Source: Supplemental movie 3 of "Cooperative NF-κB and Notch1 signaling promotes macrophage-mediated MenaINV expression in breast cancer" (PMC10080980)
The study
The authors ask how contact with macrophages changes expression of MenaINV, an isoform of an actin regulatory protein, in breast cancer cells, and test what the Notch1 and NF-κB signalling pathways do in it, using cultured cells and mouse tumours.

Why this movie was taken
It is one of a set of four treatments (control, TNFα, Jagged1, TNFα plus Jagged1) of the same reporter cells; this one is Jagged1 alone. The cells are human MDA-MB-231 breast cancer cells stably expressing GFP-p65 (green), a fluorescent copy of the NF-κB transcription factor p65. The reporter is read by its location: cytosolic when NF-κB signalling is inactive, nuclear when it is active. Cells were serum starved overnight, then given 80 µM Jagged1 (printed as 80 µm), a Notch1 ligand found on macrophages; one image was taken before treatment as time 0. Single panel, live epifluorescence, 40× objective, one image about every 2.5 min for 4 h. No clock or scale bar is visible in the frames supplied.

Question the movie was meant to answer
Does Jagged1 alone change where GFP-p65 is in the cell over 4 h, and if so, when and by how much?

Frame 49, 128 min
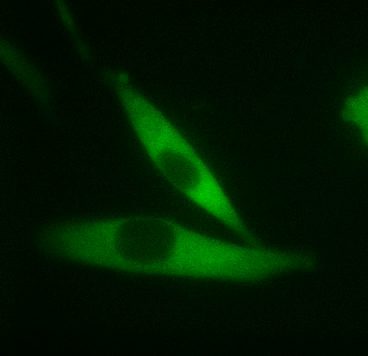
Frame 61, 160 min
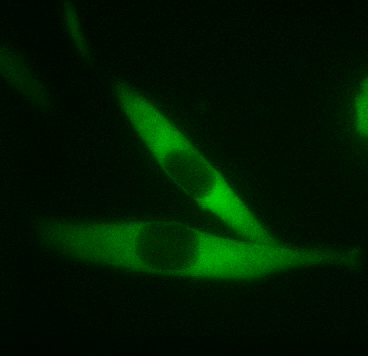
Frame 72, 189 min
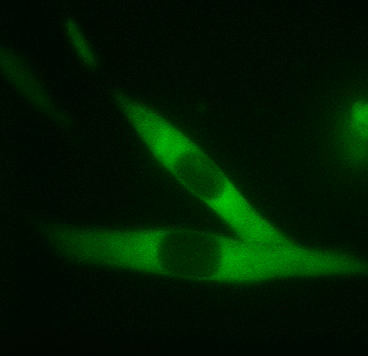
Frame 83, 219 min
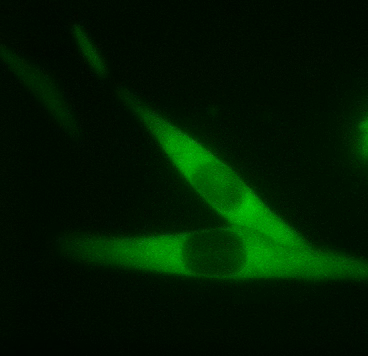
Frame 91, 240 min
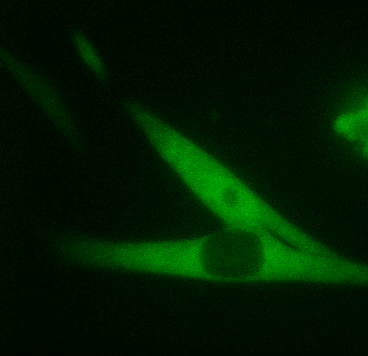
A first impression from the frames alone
Late p65 entry into one nucleus while the touching neighbour stays at rest. Frames: after more than 200 min with a dark nucleus, the narrow cell's nuclear GFP-p65 climbs from about 211 min and matches the cytoplasm by 240 min, leaving only a small dark spot. Its cytoplasm dims meanwhile. The broader cell's nucleus stays dark in the same images, so illumination or focus does not explain it. Established: ligand that frees p65 through IKK usually acts within tens of minutes, as in the companion TNFα movie. Inference: a delay of over three hours fits an indirect route, such as Notch-driven transcription, falling IκB synthesis or a secreted cytokine, with a cell-specific threshold. Spontaneous activation is not excluded.

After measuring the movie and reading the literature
One cell switches on late; its neighbour doesn't
After Jagged1 was added, one breast cancer cell kept the signalling protein p65 out of its nucleus for nearly three and a half hours and then let it in within about half an hour, while the cell touching it did not respond; the paper describes only a slow average rise.

Tests that would name a cause (Notch, IKK or cytokine blockade; a long many-cell control) cannot be run on these files, so cause and mechanism are untested.

The event itself is real. In the narrow cell p65 stays out of the nucleus until about 208 min (N/C about 0.3-0.37), then climbs to 1.04 by the last frame, half-rise 219 min, 10-90% about 25 min. A steady rise over four hours fits far worse than a late hinge or sigmoid. A nucleolus-like dark spot appears inside the nuclear outline, and fixed-distance profiles show the cytoplasm losing 12-17%, although a peak-based measure did not show it. The touching cell moves only from 0.29 to 0.31. Saturation, focus and splicing do not explain this.

Across the two Jagged1-alone movies, 3 of 5 scoreable cells enter late and 2 stay dark. In the 6DT1 movie the followed cell starts near 110-120 min, pauses, then exceeds 1.1; an upper-right neighbour stays dark (24-33 against 59-100 in adjacent cytoplasm), but a lower neighbour also fills, at about frames 64-73. So onsets there are not clearly independent, and the followed cell's rise is stepped or gradual. Steep switching is therefore shown in 1 of 2 full traces. Both control cells stay at or below 0.44, though the matching control file may end near 160 min. The TNFα cell fills in about 6 min and empties again.

The paper already reports late entry under Jagged1 as a slow mean, pictures these two cells at 240 min, and shows endogenous p65 up at 4 h. What it does not say is that the mean need not describe each cell: one did nothing for over three hours and then responded within half an hour, beside one that did nothing. A mixture of responders and non-responders would help explain the slow mean and its widening error bars, but that is inference from five cells in movies picked as representative; a graded rise in other cells would fit too.

Delayed, variable, all-or-none NF-κB entry is known for weak LPS, spontaneous entry for untreated fibroblasts, and Notch1-dependent p65 recruitment for this cell line. Limited searches found no single-cell p65 time course under Jagged1. The first reader's observation holds; the indirect route remains one possibility among Notch-driven transcription, IκB loss, retention, a secreted signal and chance. The cheapest next step is to plot onset and slope from the authors' existing single-cell traces.

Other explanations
(1) Spontaneous activation, about 25% for this cell. For: 15% of untreated GFP-p65 mouse fibroblasts peaked within 2 h and 70% within 15 h (PMC3942427); the matching control may end early. Against: different cell type; the 45-cell control mean in Fig. 2B is flat to about 230 min; the other Jagged1 movie repeats it.
(2) Graded NICD-driven retention in every cell (the authors' mechanism), about 20%. For: the mean curve; the gradual whole-trace fit in 6DT1. Against: narrow cell flat for about 203-208 min; 2 of 5 cells stay dark. A delayed, cell-specific form of retention would merge with the best explanation.
(3) Local secreted or damage signal as proximal trigger, about 25% (overlaps the best explanation). For: delay; a blebbing cell in the main field; two touching 6DT1 cells changing close together. Against: the broad cell, touching, and a 6DT1 neighbour do not respond.
(4) Focus, thickness, overlap or bleaching, under 3%. Against: nucleolus-like dark spot; neighbour unchanged in the same frames.
(5) Imaging stress or contact: not excluded; contact existed from the start.

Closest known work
Nearest: PMC10080980 (source, opened): the same late Jagged1 entry, reported as a slow mean and pictured at 240 min. Left as new: the single-cell time course in the narrow cell and the responder/non-responder split.
PMC4608393 (opened): low-dose LPS gives delayed, variable, all-or-none NF-κB entry in a minority of 3T3 cells; different ligand and cell.
PMC3942427 (opened): spontaneous p65 entry and heterogeneous responses in fibroblasts.
PMC6289043 (opened passages): in MDA-MB-231, NICD raises NF-κB reporter activity and Jagged1-bearing fibroblasts recruit p65 to the cIAP-2 promoter through Notch1; no live p65 imaging in passages read.
PMC4033603 (search opening only, not opened): NOTCH1 can initiate NF-κB activation in T cells.

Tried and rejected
Automatic dark-hole segmentation missed most frames and a free tracker jumped between nuclei; replaced by hand-seeded tracking. Positive control: the same measure finds TNFα entry at frames 5-7 and the return to about 0.2. My earlier claim that onset is asynchronous and abrupt in general was narrowed: a check shows a second 6DT1 cell filling close in time to the first, and a gradual whole-trace fit. In both controls and the broad cell a sigmoid or hinge also fits slightly better than a line (BIC gains 3-10), so such a gain alone is not evidence of a switch; the narrow cell's gain is 288 and the 6DT1 cell's 109. A link to the upper-right third cell could not be tested.

